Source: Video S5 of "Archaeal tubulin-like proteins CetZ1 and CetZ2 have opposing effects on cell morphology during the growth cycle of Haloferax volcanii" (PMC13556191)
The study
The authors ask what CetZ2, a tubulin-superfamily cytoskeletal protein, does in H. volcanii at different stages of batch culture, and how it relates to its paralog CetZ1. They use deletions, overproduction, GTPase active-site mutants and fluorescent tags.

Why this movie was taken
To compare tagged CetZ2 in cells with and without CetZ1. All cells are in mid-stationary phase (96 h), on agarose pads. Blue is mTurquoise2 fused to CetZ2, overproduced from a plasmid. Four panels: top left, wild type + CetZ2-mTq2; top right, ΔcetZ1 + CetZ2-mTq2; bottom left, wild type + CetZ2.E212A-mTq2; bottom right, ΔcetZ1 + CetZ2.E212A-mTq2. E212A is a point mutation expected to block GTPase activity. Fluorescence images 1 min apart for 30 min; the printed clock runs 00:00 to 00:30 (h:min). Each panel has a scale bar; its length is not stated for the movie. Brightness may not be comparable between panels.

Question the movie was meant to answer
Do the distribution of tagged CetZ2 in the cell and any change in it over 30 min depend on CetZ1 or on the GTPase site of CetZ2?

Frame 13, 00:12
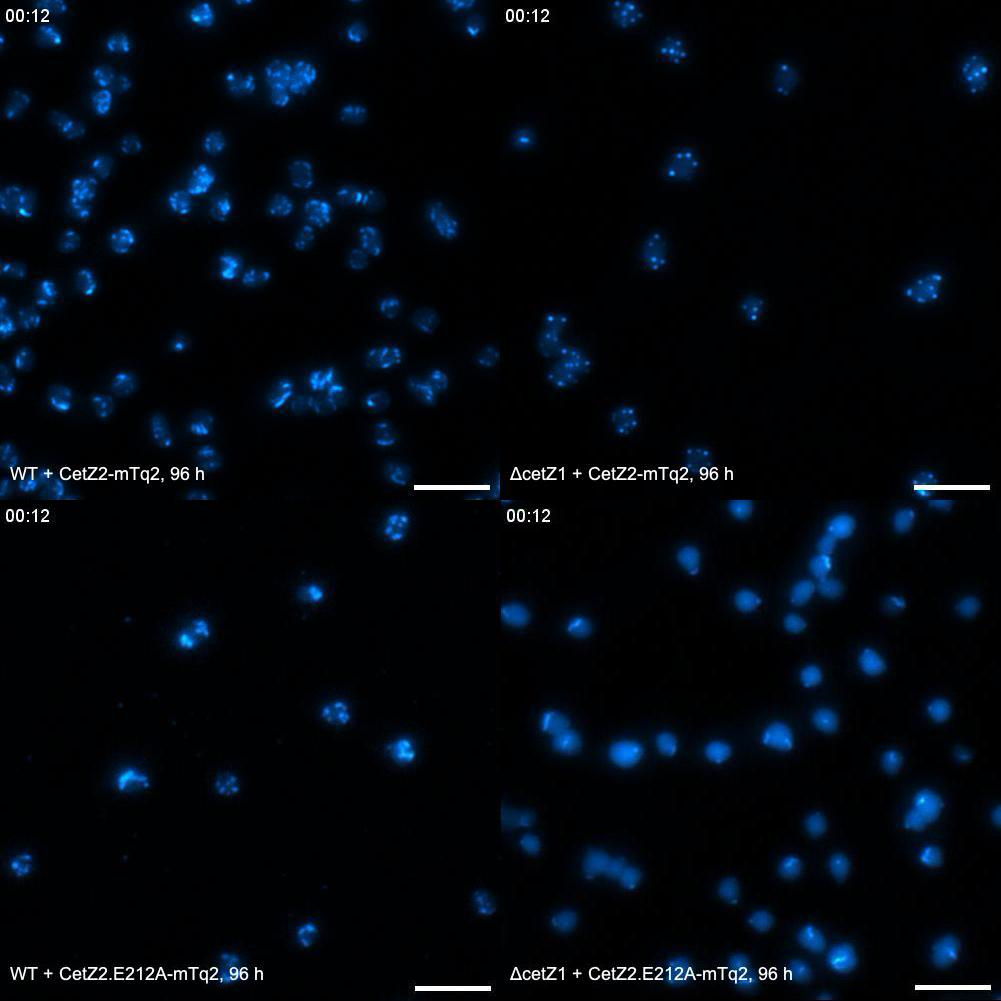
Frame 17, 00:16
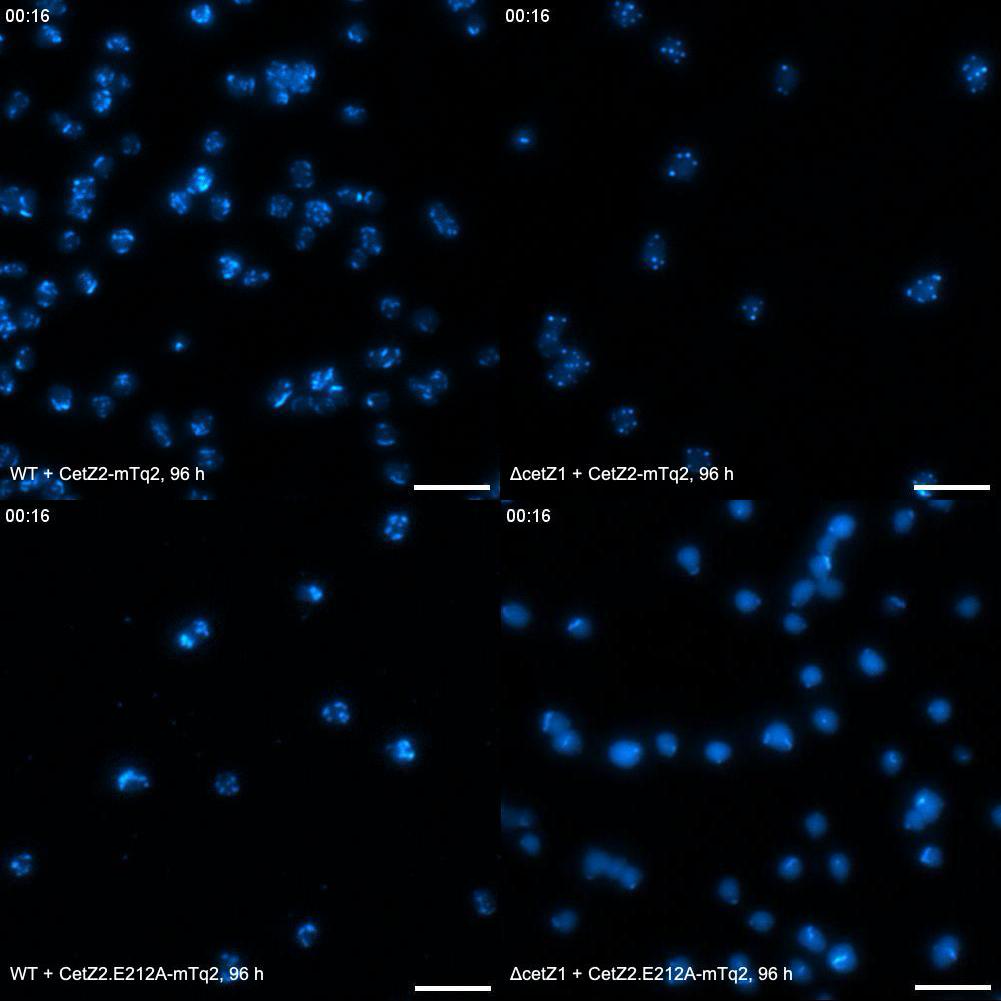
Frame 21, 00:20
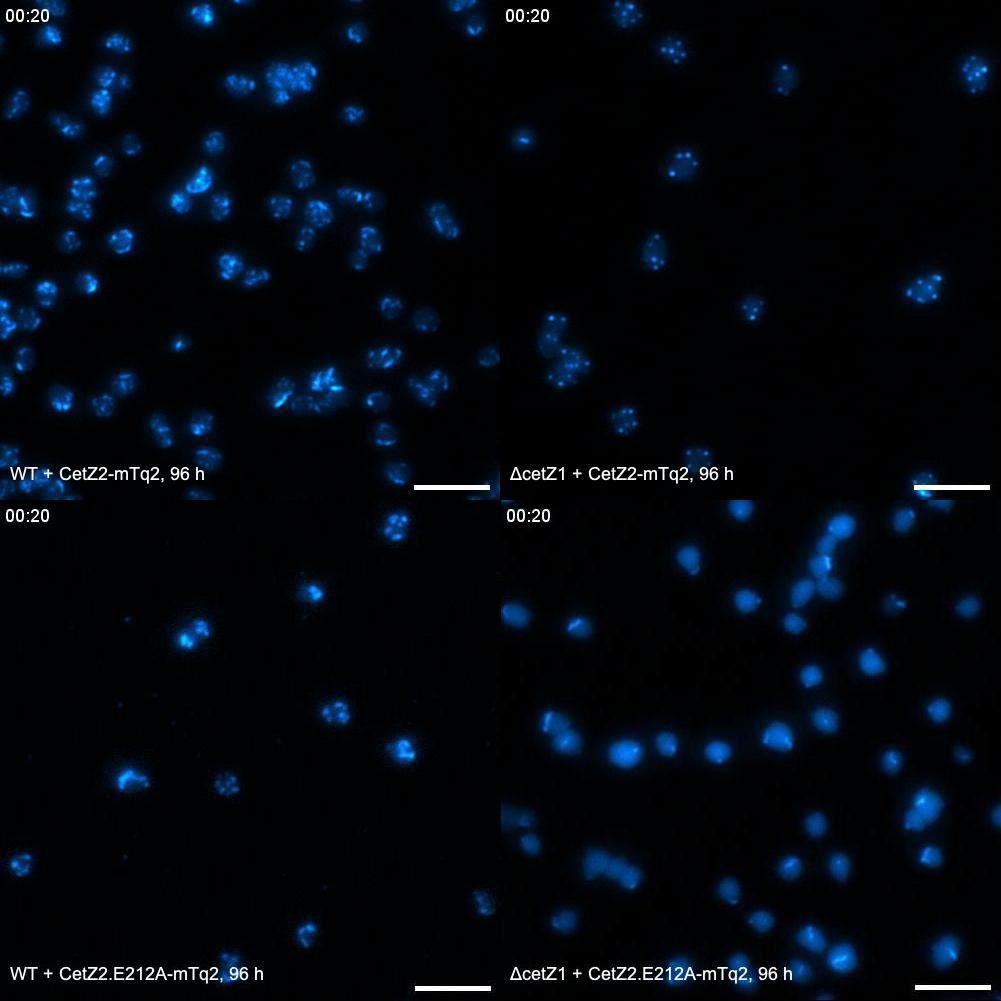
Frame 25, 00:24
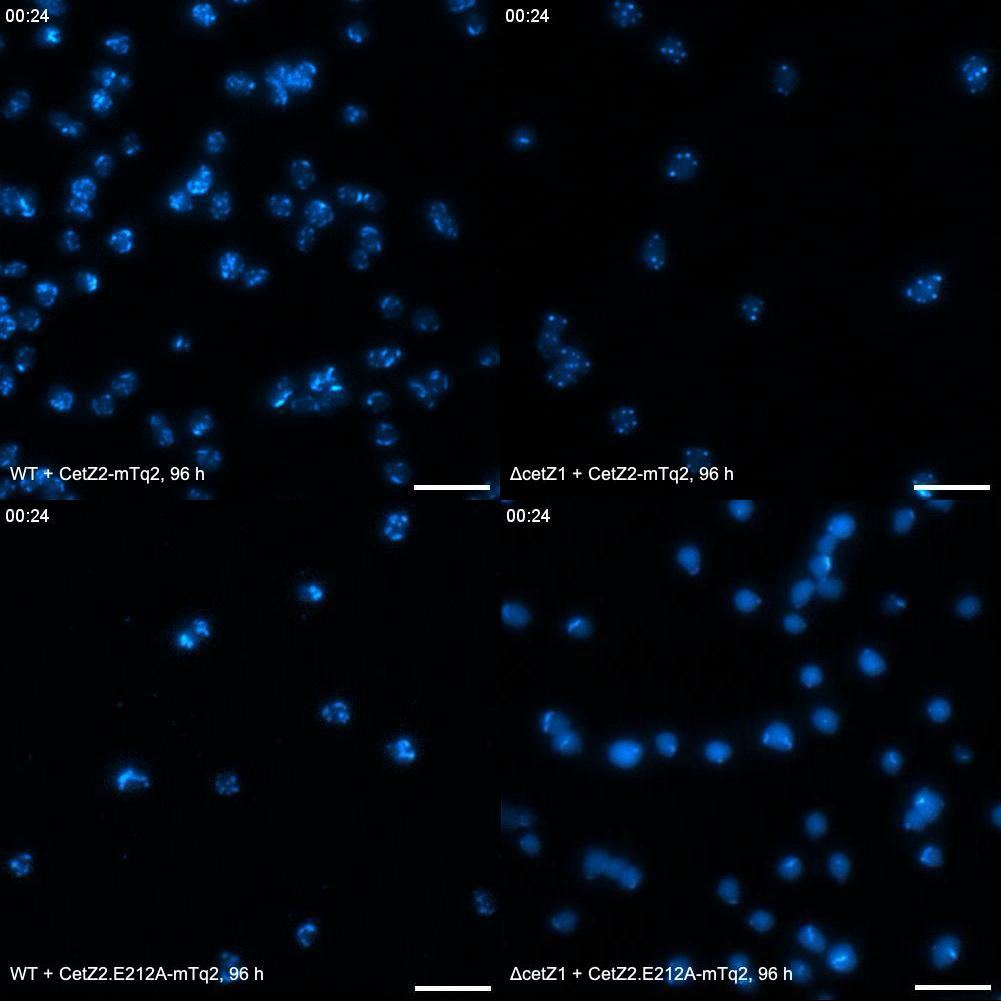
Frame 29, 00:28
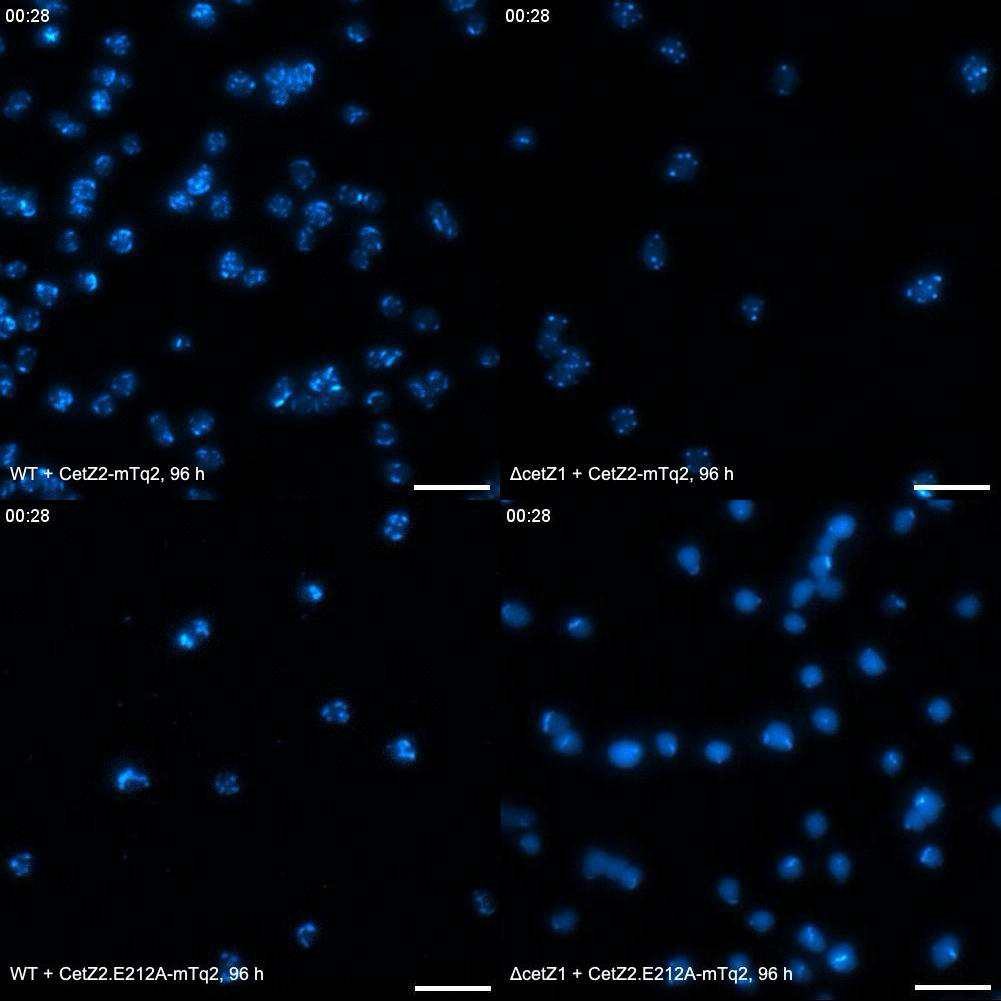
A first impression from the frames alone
Bars of CetZ2 face each other across a cell contact and outlast the remodelling around them. Two bright, roughly parallel bars flank the contact and stay until 00:30, while CetZ2 in most nearby cells rearranges. Inference: a contact or a recently formed division face may provide flat or chemically distinct envelope that captures or protects filaments. The pair could instead be one constricting cell with CetZ2 on both sides of the division site. One pair only, so chance alignment is possible.

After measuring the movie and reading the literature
One facing pair of CetZ2 spots, probably chance
In one of 24 touching pairs of archaeal cells, bright CetZ2 patches face each other closely across the contact for about 20 minutes, but CetZ2 spots on contact sides last no longer than spots elsewhere, so chance alignment of ordinary patches is the likeliest reading.

Two limits first. The claim needs a contact-versus-free-edge comparison, which I ran and which came out against it, and a phase, membrane or FtsZ image to tell contact from constriction, which this movie lacks.

CetZ2 in mid-stationary Haloferax cells forms envelope patches, some moving and some still. The first reader saw two facing across an apparent contact and proposed that contacts capture or protect filaments.

Both structures are real: the field does not drift and the peaks are resolved about 0.45 um apart. But they are not a matched static pair. The left patch is present in frame 1 and moves about 0.1 um in 30 min. The right one climbs about 0.6 um along the contact by frame 19, then slides back and rounds up by frame 31. 'Outlasting the remodelling' therefore fits the left patch only. At 0.3-0.4 um with aspect ratio below 2, 'bar' is generous.

Persistence is not special to contacts. In 24 hand-marked touching pairs from four CetZ2-mTq2 panels, spots facing the partner keep a median 0.61 of their contrast and other spots 0.59 (40 vs 102 spots, p=0.26); without the target, 0.59 and 0.60. Lone cells hold spots as persistent as the left one. The paper classes 34% of cells at this stage as confined and 42% as circling. A parked patch met by a travelling one needs nothing new; that assignment is inference.

Facing frequency is less clean. Both cells' most persistent spots face within 45 degrees in 2 of 24 pairs (1.5 expected), within 30 degrees in 2 (0.67), and within 15 degrees only in the target (0.17). Single cells lean above chance: 17 of 48 (12 expected). Frame 31 alone gave 3 of 13 both-facing pairs, P 0.04 uncorrected. Automatic segmentation found one facing pair in S8 that hand marking did not reproduce. The target was chosen for its alignment, and neighbour bleed-through may favour facing, so I treat these as weak; a modest contact effect is not excluded.

Constriction stays open. The junction is narrower than the lobes, but its width does not shrink over 30 min and both lobes are the size of lone cells.

I found no text on contacts in the source, and Figs S4, S6 and S7 plot nothing on it; main figure images were unavailable. Passages opened from papers on bridges and junctions do not report CetZ2 there. Verdict: one real alignment in 24 pairs, best read as chance among dynamics already reported; contact capture is not supported.

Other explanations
1) Contact-specific capture or protection of CetZ2 (about 7%). For: tight alignment in 1 of 24 pairs and the mild facing excesses above. Against: no lifetime difference facing vs elsewhere, no hand-confirmed repeat in 11 other-movie pairs. A modest effect is not excluded. 2) One constricting or recently divided cell with CetZ2 on both sides of the division site (about 15%). Needs phase, membrane or FtsZ images, which this movie lacks. For: width dips to about 17-20 px at the junction against 22-24 px in the lobes in frame 1; CetZ patches at mid-cell are reported in log phase. Against: junction width does not shrink (17-22 px in frame 1, 20-22 px in frame 31), and lobe areas of 478 and 406 px match lone cells (185-624 px, n=14); blur limits both measures. 3) Display, codec or overproduction artefact (about 3%). For: panel mean rises 15.9 to 21.9, histogram-matching bleach correction is in Methods, and Fig. S4G shows a static bright clump at 1 mM Trp. Against: two resolved peaks move independently, and this movie used 0.2 mM Trp.

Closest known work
Nearest: PMC13556191 (source, opened): same strain, stage and movie; reports static envelope patches beside travelling ones. Left over as new: only the single facing pair, which it does not mention. PMC11621097 (opened passages): CetZ1 foci at mid-cell and poles in log phase; different protein and stage. PMC7838353 (opened passages): H. volcanii cell-cell bridges with unidentified thin helical filaments about 199 nm long; no bridge is resolved here and no protein is named there. PMC7617734 (opened passages): haloarchaeal junctions under compression, FtsZ-independent; the passages returned do not concern CetZ. PMC10606840 (search result only): tubulin-like gene mutants in early biofilms.

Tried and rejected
Automatic brightness-based segmentation gave 3 of 18 cells facing and 0 of 9 pairs in the main panel but missed the target pair, so it lacked a positive control there; it also gave 1 of 5 both-facing in S8 bottom left. Hand-marked centres replaced it. Single-frame facing counts were 7, 8 and 8 of 26 at frames 1, 12 and 31 (6.5 expected); both-facing 2, 2 and 3 of 13 (0.8 expected; 2, 1 and 2 without the target). E212A and delta-cetZ1 panels do not help with persistence because nearly all their spots are retained (95-100%). Intensity growth of the bars was not used because display or bleach correction changes brightness.

